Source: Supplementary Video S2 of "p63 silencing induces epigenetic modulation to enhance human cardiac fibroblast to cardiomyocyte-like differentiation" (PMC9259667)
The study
The authors treat cardiac fibroblasts with lentiviral vectors meant to turn them into cardiomyocyte-like cells. They test whether lowering p63, a p53-family gene, together with the cardiac factors Hand2 and Myocardin (H/M), affects this conversion, and compare it with other treatments.

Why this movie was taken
It is one of three videos, one per treatment, used to examine cell function. Adult human cardiac fibroblasts received GFP-labelled vectors carrying p63 short hairpin RNA (shp63) plus H/M. One week later they were replated onto untreated neonatal rat cardiomyocytes at 1:10; co-cultures were examined after about 4 weeks, at room temperature. Green is GFP and marks treated human cells; the rat cells carry no GFP, so they are not expected to be visible. Single panel, epifluorescence on an inverted microscope. The methods describe electrical field stimulation, but whether it was on in this clip is not stated. No clock or scale bar is shown; frame interval and pixel size are not given.

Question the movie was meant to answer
What, if any, mechanical activity do the GFP-labelled cells show in co-culture?

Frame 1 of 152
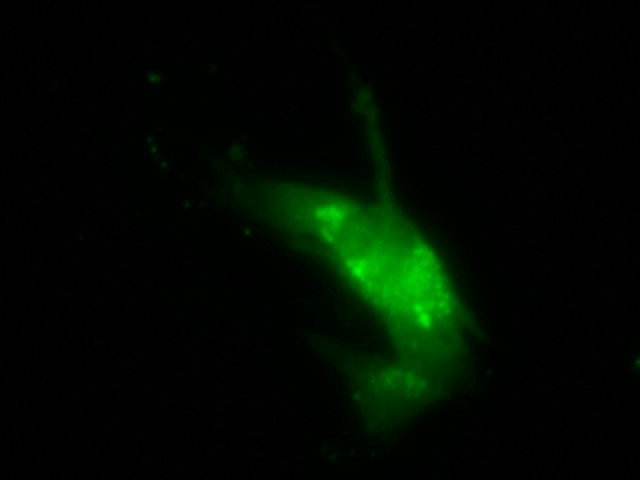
A human cardiac fibroblast that received shp63 plus Hand2/Myocardin about five weeks ago sits among neonatal rat cardiomyocytes, which carry no GFP and so go unseen. In cardiomyocytes generally, an action potential opens L-type calcium channels, ryanodine receptors release more calcium from the sarcoplasmic reticulum, and sarcomeres shorten until calcium is pumped away. Knocking down p63 while supplying two cardiac factors is meant to let the fibroblast build some of this machinery. The test is whether the GFP-positive cell shortens and relaxes repeatedly. Movement alone will be ambiguous, because beating rat neighbours could tug on it, or drive it electrically if gap junctions have formed.

At this moment the cell is well spread and apparently attached, with a thick elongated body, a long thin process and tapering ends; a dimmer lobe at one end may be part of it or a second treated cell. GFP fills the cytoplasm, so the vector is still expressed. Brighter granules cluster in the body, probably vesicles, lysosomes or GFP aggregates, and will serve as internal markers of deformation. No striations are resolved, but cytosolic GFP would not label sarcomeres. One still frame cannot say whether the cell is relaxed, contracted or quiescent.

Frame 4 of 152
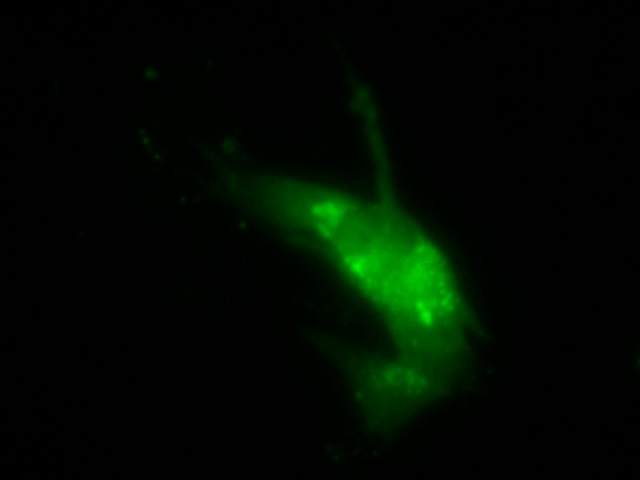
The treated cell is stretched along its long axis. Its tapered end and the nearby granule cluster shift outward, while the granules at the opposite end of the body barely follow along that axis and slide sideways instead, so the cell lengthens by about 3%. This graded displacement, and a distant speck that hardly moves, argue against a simple stage shift. The clip shows one repeated image before the step, so neither a rest beforehand nor the abruptness of the stretch can be judged.

The faint specks beyond the tapered end, probably debris stuck to the unlabelled layer, move the same way and farther than the cell body does. The surrounding layer is therefore deforming too, most strongly outside the GFP-positive cell. The simplest reading is that unseen rat cardiomyocytes beyond that end have contracted and pulled the attached cell with them. The alternative is that the treated cell began shortened and is now relaxing, letting the layer recoil. One step cannot separate these; whether the motion reverses and repeats, and whether the cell ever leads its surroundings, will help.

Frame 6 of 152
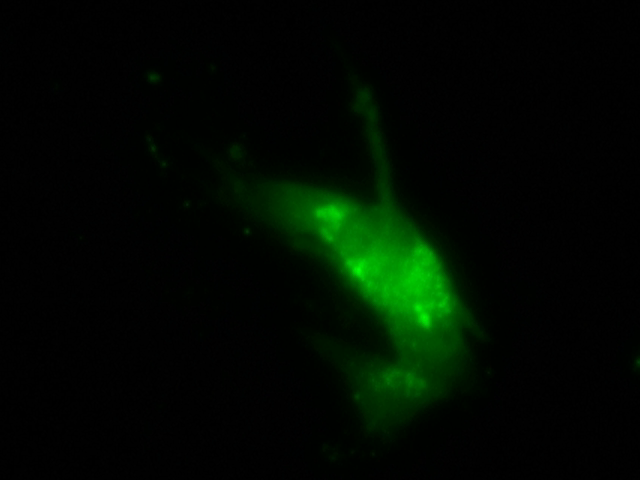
The attached cell reverses its earlier stretch. The tapered end and nearby granule cluster move inward, while the granules deeper in the body slide back sideways, so the body shortens by about 3% and regains nearly its first length. Frame 5 repeats the image of frame 4, so it does not show that the stretch was held. A reversible out-and-back motion fits beating, although one cycle cannot establish rhythm.

The specks beyond the tapered end again travel farther than the cell does, which a contraction confined to the treated cell would not readily produce. Neighbouring rat cardiomyocytes are therefore still likely to supply much of the force. The specks, body granules and fragments below the cell converge loosely toward the unlabelled area along its concave side, so a hidden cell there may be contracting now. That weakens my earlier preference for contraction beyond the tapered end; the first step may instead have been relaxation. Active shortening by the treated cell remains possible.

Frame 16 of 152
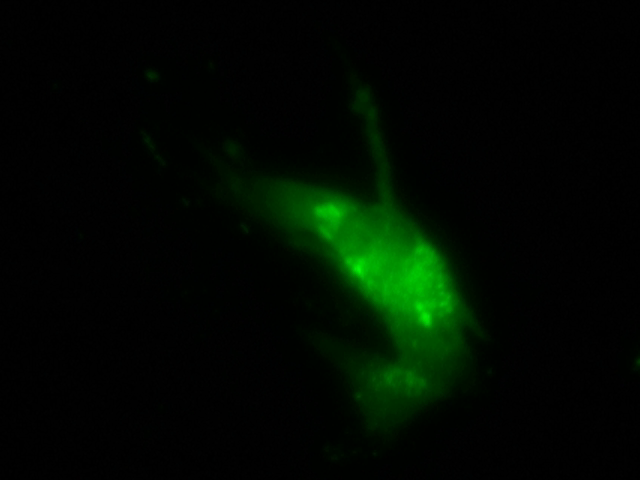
The treated cell keeps cycling between slightly shorter and slightly longer states, so the earlier out-and-back motion was not a single event. It is longer by about 1.5% at frame 8, comes part of the way back by 10 to 13, and lengthens again by 16. The granules near the tapered end do most of the moving along the cell, the deep ones little, and the cell keeps its overall form and attachments. Repeated, reversible strain like this fits beating, spontaneous or paced, better than migration or slow fibroblast contracture.

The specks beyond the tapered end double or smear along the out-and-back direction at 8, 12 and 16, meaning the layer moved within those exposures. These images therefore average two states, which may be why the stretches look only half as large as the first. The greater motion outside the GFP-positive cell persists, so unseen rat cardiomyocytes probably still drive much of it. The treated cell has not been seen to lead, and its own active shortening remains unproven.

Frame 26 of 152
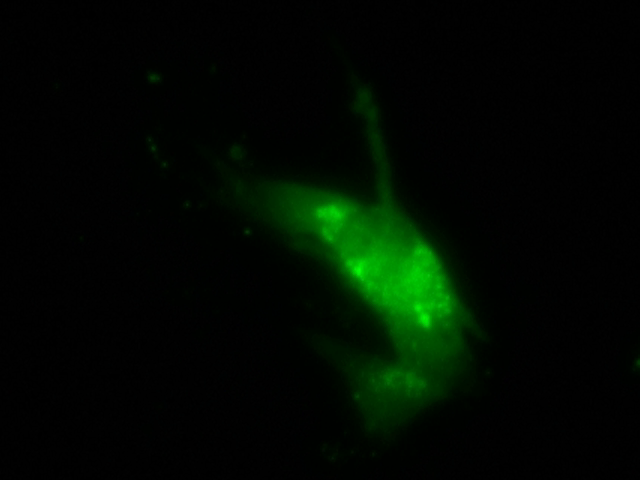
The treated cell recoils from the stretch at 16 and goes through two more full strain cycles: its ends draw together by frames 17, 21 and 26 and move apart at 19 and 23. The distance between the cluster near the tapered end and the granules deep in the body grows by 2.5 to 3% in each new stretch and returns to the same short value, with no drift or net shortening. Such repeatable recovery suggests that elastic, attached tissue is being loaded cyclically. The stretches at 15, 19 and 23 are four frames apart, a first hint of rhythm.

The specks beyond the tapered end return to nearly the same place, and look compact, in all three short states, but are smeared at 16 and somewhat at 19. The short state may therefore be rest, with rat cells beyond that end pulling the treated cell longer on each beat. Against this, the specks are just as compact at 23, so the long state is also briefly steady. Active shortening by the treated cell remains undemonstrated.

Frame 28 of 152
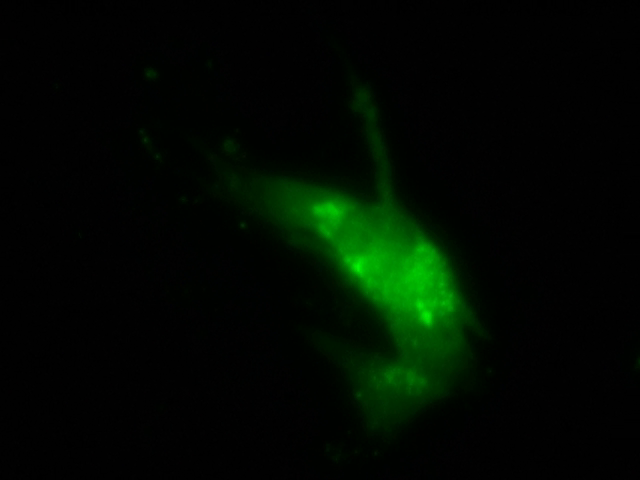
The treated cell lengthens again between frames 26 and 28, another stretch phase of the same cycle. The granule cluster near the tapered end moves outward and the cluster midway along the concave edge follows nearly as far, while the granules deep in the body slide sideways toward the convex edge and hardly move along the axis. The gap between the first and last widens by about 2.5%, so strain runs through the cell body, on top of a small sideways shift shared with the dim lobe.

Specks beyond the tapered end again move farthest, but the outermost one moves about half as far as those nearer the cell. The layer between them therefore shortens by about 4 to 5% while the treated cell lengthens. If the specks are attached to that layer, this favours unseen rat cardiomyocytes contracting there and pulling on the treated cell, as I tentatively concluded at frame 26. It rests on a few faint specks, and the treated cell could still be relaxing at the same time. Its own contraction is not shown.

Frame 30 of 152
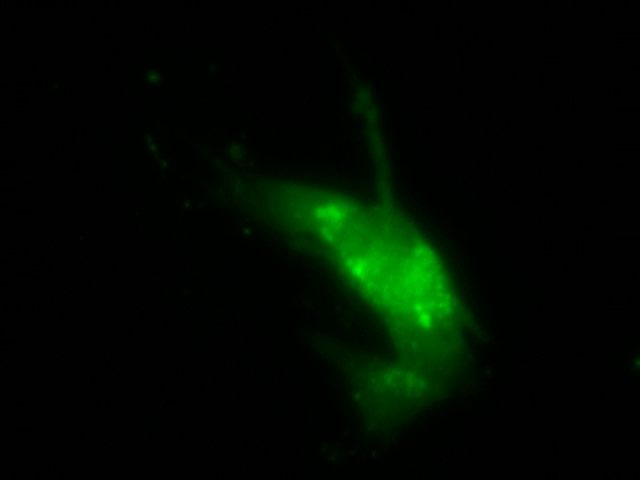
The treated cell returns to its shorter state between frames 28 and 30. The granule clusters near the tapered end and midway along the body both move inward, while the deep granules slide back sideways, closing the end-to-end gap by about 2%. A stretch of roughly 0.6% remains, so this image probably catches the end of the recoil. The strain remains elastic and recoverable, as expected of beating tissue.

The layer does the opposite: nearby specks move inward about twice as far as the outermost one, so the layer between them lengthens by a few percent. Rat cardiomyocytes there could be relaxing and letting the treated cell recoil, but the treated cell could equally be shortening and pulling the layer out. The faint tapered tip moves nearly as far as the specks beside it, and a contracting cell's tip should outrun its interior granules. My earlier argument from the specks' larger motion was therefore too strong; these two frames fit either source of force.

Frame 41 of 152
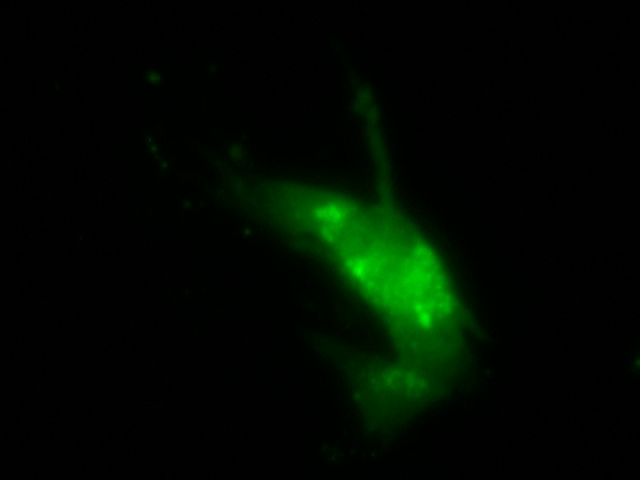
The treated cell goes through two more strain cycles and settles back into its short state. It is about 1.6% longer at frame 32, partly recoiled at 34 and 36, about 1.9% longer again at 39, and short by 41. Both stretches are clear but smaller than those at 23 and 28. Specks beyond the tapered end appear doubled at 32 and 36 and smeared at 34 and 39, so each exposure mixes short and long positions and probably hides the full stretch. By frame 41 the body granules and specks lie close to where they did in earlier short states, so the tissue recovers without creep or net shortening.

This weak, drawn-out pair resembles the one at 8 and 15, 24 frames earlier, as if a steady beat is slipping in and out of step with the image rate. The compact specks at 41 modestly support the short state as rest, and therefore stretching of the treated cell by unseen beating rat cardiomyocytes, though a brief pause at peak shortening could look similar. Active contraction by the treated cell remains unproven.

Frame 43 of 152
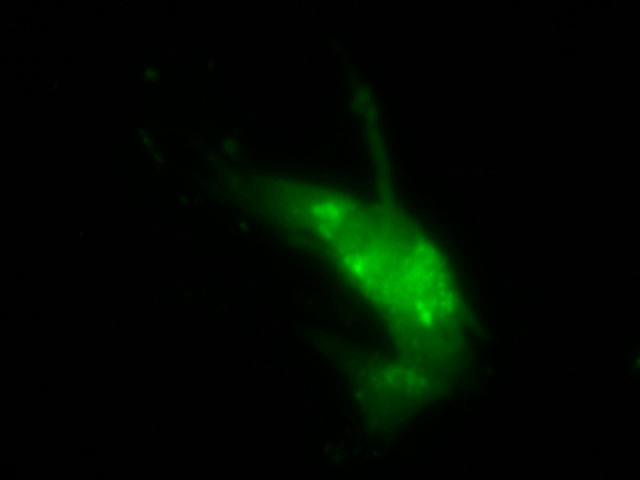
The treated cell lengthens again as another beat deforms the tissue. The granules near its tapered end move outward, the midway cluster follows less, and the deep granules hardly move along that axis, widening the end-to-end gap by about 2%. The lower lobe shifts only slightly and an isolated speck far on the opposite side stays put, so this is local strain. The long process leans slightly toward the tapered end, as expected if that side is loaded.

Beyond the tapered end, specks that were compact at frame 41 have moved outward and blurred, so the layer is probably still moving. The outermost speck again travels about half as far as several nearer ones, implying that the layer shortens while the cell lengthens. This repeat of frame 28, starting from an apparently quiet state, favours hidden rat cardiomyocytes contracting there and passively stretching the treated cell. Relaxation of a shortened treated cell could still contribute; its own contraction remains undemonstrated.

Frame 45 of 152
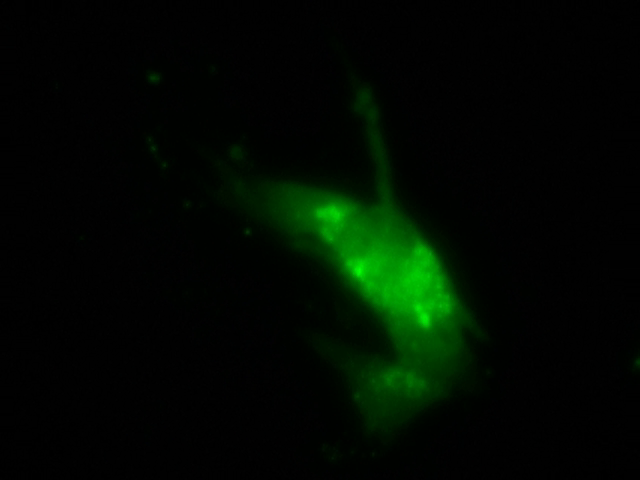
The treated cell springs back to its short state between frames 43 and 45. Granules near the tapered end and midway along the body move inward while the deep granules slide back sideways, closing the end-to-end gap by nearly 3%. The process swings back slightly from the tapered side, as if that side has been unloaded.

Specks nearer the tapered end move inward farther than the outermost one, so the layer lengthens as the cell shortens. They also become compact again, suggesting that the layer has largely settled. The cell was short at 41, long at 43 and short at 45, so a whole stretch fits between successive distinct images, each shown for two or three frames. A brief departure from the short state resembles a twitch of the tissue beyond that end. That favours unseen rat cardiomyocytes contracting, then relaxing to let the treated cell recoil. Sampling this coarse could equally catch brief shortenings of the treated cell from a longer resting length, so active shortening is neither demonstrated nor excluded.

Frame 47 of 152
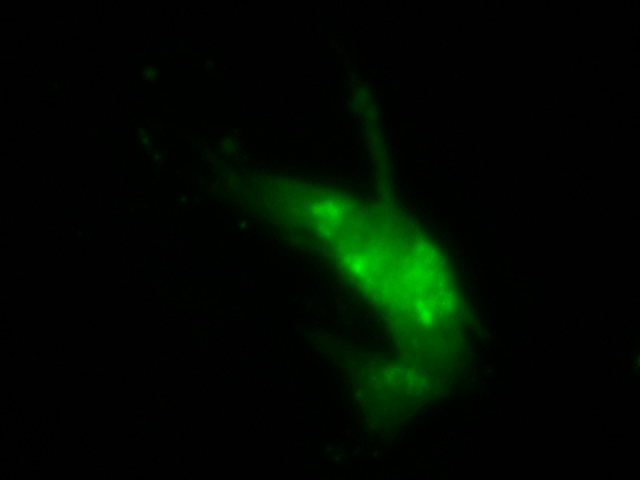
The treated cell is stretched again by frame 47 as the next beat loads the tissue. Granules near the tapered end move outward, the midway cluster follows less, and the deep granules mainly slide sideways, widening the end-to-end gap by about 3%; the sideways movement is shared by much of the body.

Specks beyond the tapered end again travel farther than the cell granules, and most travel farther than the outermost speck, so the layer shortens while the cell lengthens. This supports unseen rat cardiomyocytes pulling at that end. Frame 46 repeats the image of frame 45, so it does not show the cell holding still before the pull.

Stretches at 15, 19, 23 and 28, and now at 39, 43 and 47, lie four to five frames apart, and the weaker ones between them fit the same spacing if images near 10 and 36 fell between beats. That points to a steady rhythm, spontaneous or paced, sampled only about twice per beat. Active contraction by the treated cell remains undemonstrated.

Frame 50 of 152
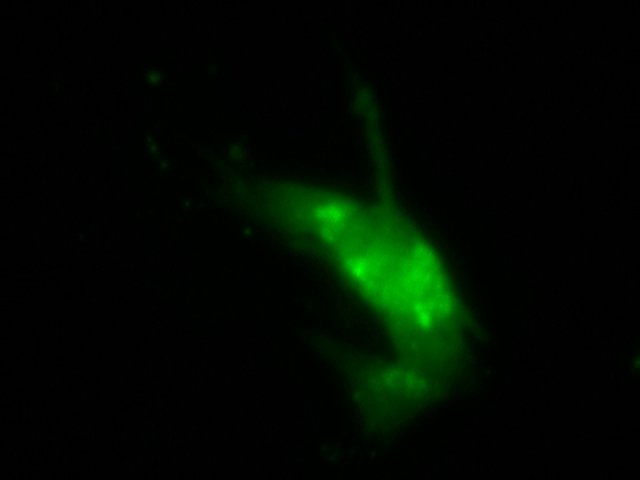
The treated cell recoils to its short state between frames 47 and 50, completing another strain cycle. The granules near its tapered end and midway along the body move inward, and the deep granules slide back sideways, closing the end-to-end gap by about 3%. The cell keeps its attachments and returns to the length it had at 45, so the strain is again recovered elastically.

Most nearby specks move inward farther than these granules and than the outermost speck, so the layer lengthens as the cell shortens. This fits hidden rat cardiomyocytes relaxing. At the other end, the dim lobe and its projection drift together toward the concave side, while the fragments below the lobe move toward the concave side too, closing on the specks near the tapered end by about 4%. The layer flanking the cell therefore shortens about as much as the cell does. A hidden cell on the concave side may be contracting, or the whole region may be recoiling together; active shortening within the main body remains possible.

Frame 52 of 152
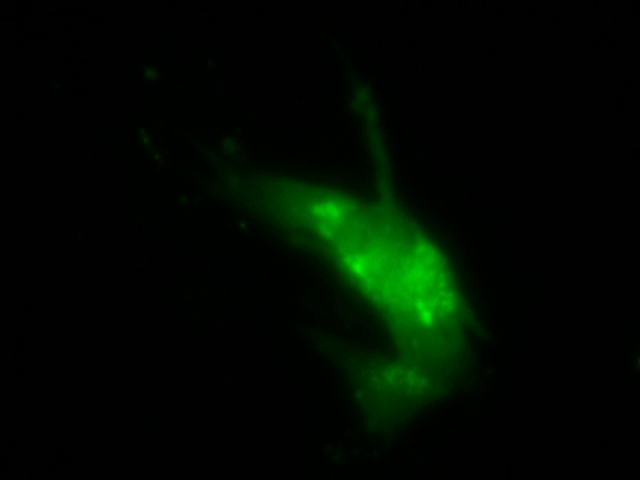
The treated cell lengthens again by frame 52 as another beat loads it. Granules near the tapered end move outward, the midway cluster follows nearly as far, and the deep granules slide sideways, widening the end-to-end gap by about 2.5%. The fragments below the dim lobe shift away from the tapered end, so the layer on the concave side is stretched by nearly 4% along with the cell; the lobe and its projection only follow the shared sideways shift.

Specks just beyond the tapered end again travel farther than the granules, and about twice as far as the outermost speck: the layer there shortens as the cell and its flank stretch. This best fits contraction of unseen rat cardiomyocytes beyond that end.

Frame 51 repeats the image of frame 50, so the onset could lie anywhere in that gap. The stretch comes five frames after the one at 47; with images only every two or three frames, spacings of four and five frames suit one steady rhythm. Active contraction by the treated cell remains undemonstrated.

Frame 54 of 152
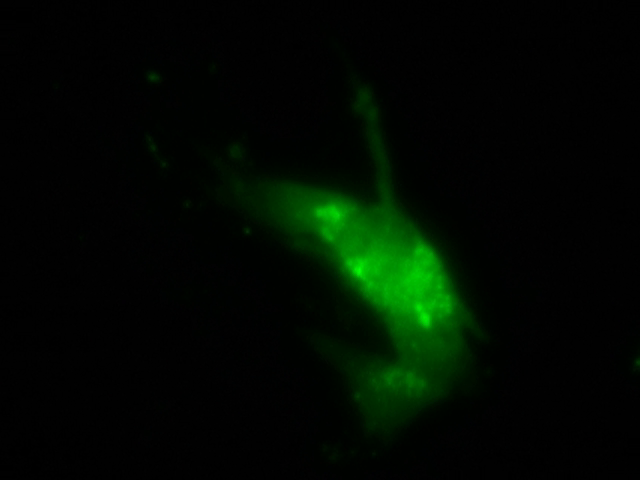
The treated cell recoils most of the way by frame 54, after the stretch at 52. Granules near the tapered end and midway along the body move inward and the deep granules slide back sideways, closing the end-to-end gap by nearly 2% and leaving the cell about 0.8% longer than at 50. The isolated speck far beyond the opposite side barely moves, so this remains tissue motion rather than a stage shift.

Several specks beside the tapered end move farther inward than the outermost one, so the layer between them lengthens again, as expected if unseen rat cardiomyocytes there are relaxing. The small remaining stretch, with the specks still short of their earlier positions, suggests that this image caught the tail of the recoil, so the return is probably gradual. Frame 53 repeats 52, so its exact start is not seen. A gradual return fits an elastic cell following relaxing neighbours, though active shortening could still assist. The treated cell's own contraction remains undemonstrated.

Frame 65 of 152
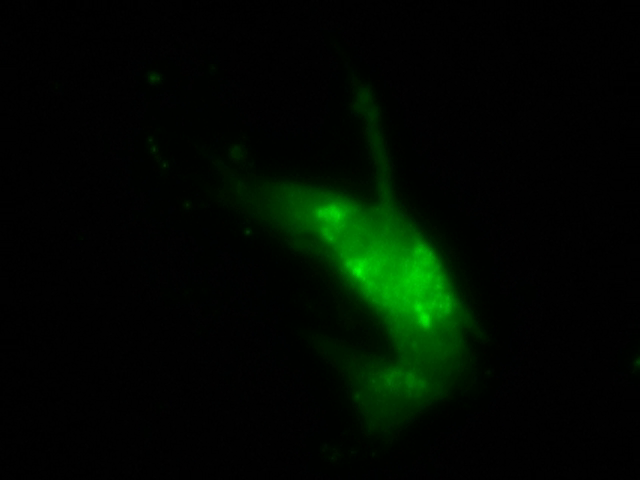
The treated cell goes through two more stretches. It is about 1.4% longer at 56, still about 1.5% longer at 58, nearly back by 61, about 2.4% longer at 63, and fully short at 65. Specks beyond the tapered end appear doubled at 56, with both resting and displaced positions in one exposure, and are smeared at 58 with most of their light near rest. Those two images therefore probably catch the start and the end of one beat rather than two beats, and 63 belongs to the next.

The doubled specks mean that part of the cycle is a quick jump, whereas the smears at 58 and 63 suggest a slower change elsewhere. By 65 the specks are compact and lie where they did in earlier sharp short states, so there is no creep. Weak stretches like 56 and 58 also appeared near 8 and 32, each 24 frames apart, as a steady beat sampled about twice per cycle would give. This is compatible with cyclic pulling by unseen rat cardiomyocytes. Active contraction by the treated cell remains undemonstrated.

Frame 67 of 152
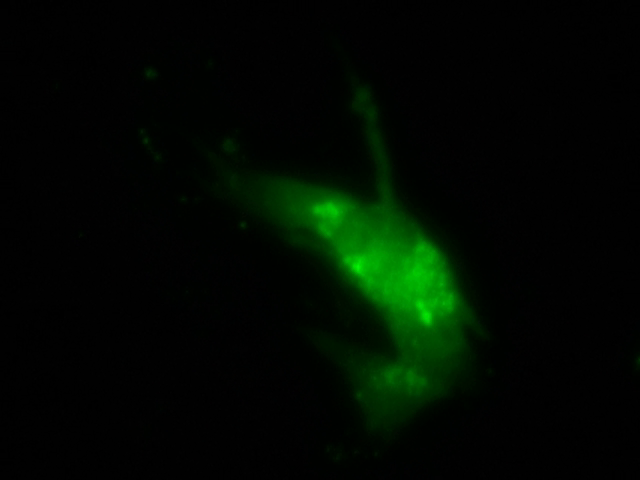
The treated cell lengthens again by frame 67 as another beat loads it. Granules near the tapered end move outward, the midway cluster follows less and the deep granules slide sideways, widening the end-to-end gap by about 3%; the sideways shift is shared by much of the body. Frame 66 repeats frame 65, so the cell is not shown resting beforehand.

Several specks just beyond the tapered end travel about twice as far as both those granules and the outermost speck, so the layer shortens by 4 to 5% while the cell is stretched. The specks are compact at both 65 and 67, so both extremes of the cycle are briefly steady, and sharpness does not say which is rest. The opposite strains still favour unseen rat cardiomyocytes contracting beyond that end, over relaxation of a shortened treated cell, but not decisively.

Stretches at 43, 47, 52, 56, 63 and 67, allowing one beat between 56 and 63 to be the slow one straddling 58 and 61, keep a spacing close to 4.8 frames. Regular spontaneous beating or pacing would both fit. Active contraction by the treated cell remains undemonstrated.

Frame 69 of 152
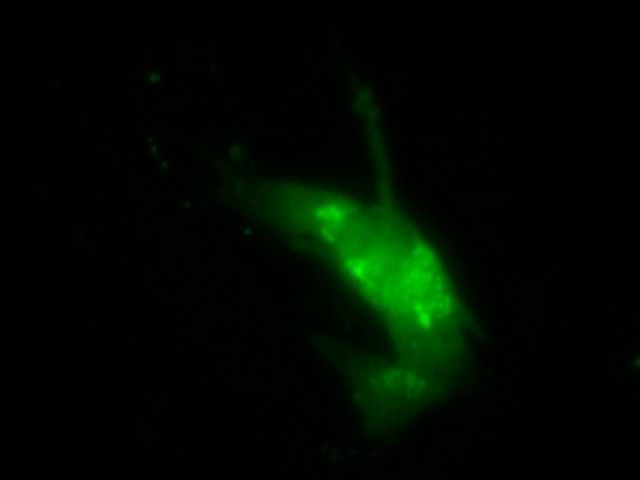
The treated cell recoils to its short state between frames 67 and 69. Granules near the tapered end and midway along the body move inward, the deep granules slide back sideways, and the end-to-end gap closes by nearly 3%. The long process swings slightly away from the tapered side, as if that side has been unloaded.

Several specks near the tapered end move inward farther than the granules and the outermost speck, so the layer lengthens as the cell shortens. That fits unseen rat cardiomyocytes relaxing and letting elastic tissue recoil. Fragments below the dim lobe shift toward the concave side and close on the specks by nearly 4%, so the convergence extends beyond the main body; a hidden cell there pulling inward remains possible, as does active shortening of the treated cell. The return does not separate these. If the rhythm of four to five frames holds, the next stretch should appear by about frame 71 or 72.

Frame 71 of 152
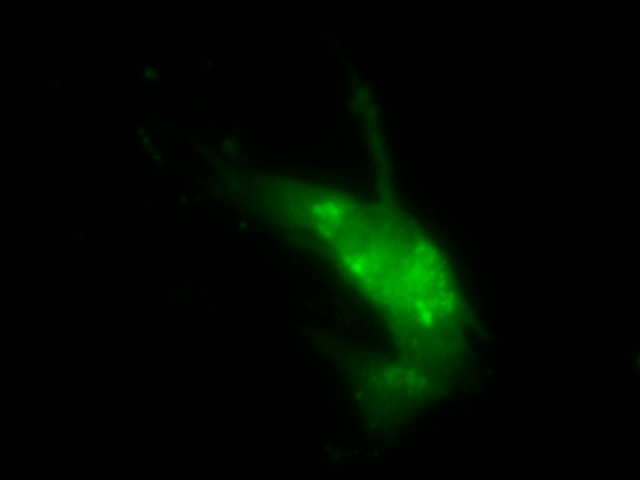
The treated cell is stretched by another beat by frame 71, when the rhythm predicted it. Granules near the tapered end move outward, the midway cluster follows less and the deep granules barely move along that axis, so the end-to-end gap widens by nearly 3%. Fragments below the dim lobe shift the opposite way, away from the tapered end. Frame 70 repeats the image of 69, so the speed of onset is not resolved.

Beyond that end, the small chain of specks travels more than twice as far as the cell's granules and farther than specks beside the tip, while the outermost speck moves much less. The layer therefore shortens by about 5% between chain and outermost speck, while tissue between the chain and the cell's tip is stretched by about 2%. If the specks are attached, unseen rat cardiomyocytes are probably contracting there, some distance away, and pulling through intervening tissue.

This stretch falls four frames after 67, so four to five frames still fits. Active contraction by the treated cell remains undemonstrated.

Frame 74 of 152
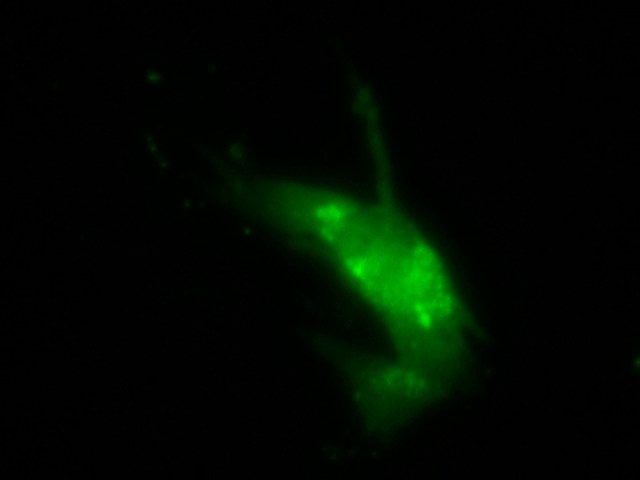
The treated cell recoils most of the way by frame 74, after the stretch at 71. Granules near the tapered end move inward, the midway cluster follows less and the deep granules slide back sideways, closing the end-to-end gap by about 2% while the cell keeps its attachments. It remains about 0.8% longer than at 69, so this image probably catches the tail of the recoil, as at 30 and 54.

The layer reverses its earlier strain pattern too. The chain of specks moves inward farthest, so its distance from the outermost speck lengthens by roughly 5%, while its distance from the cell's tip shortens. If the specks are attached, unseen rat cardiomyocytes between the chain and outermost speck are probably relaxing, letting both the intervening tissue and the treated cell recoil. A treated cell shortening actively would be expected to stretch the adjacent tissue rather than let it shorten, so this return modestly favours passive recoil. Some active contribution is not excluded, and the exact timing of release is not resolved.

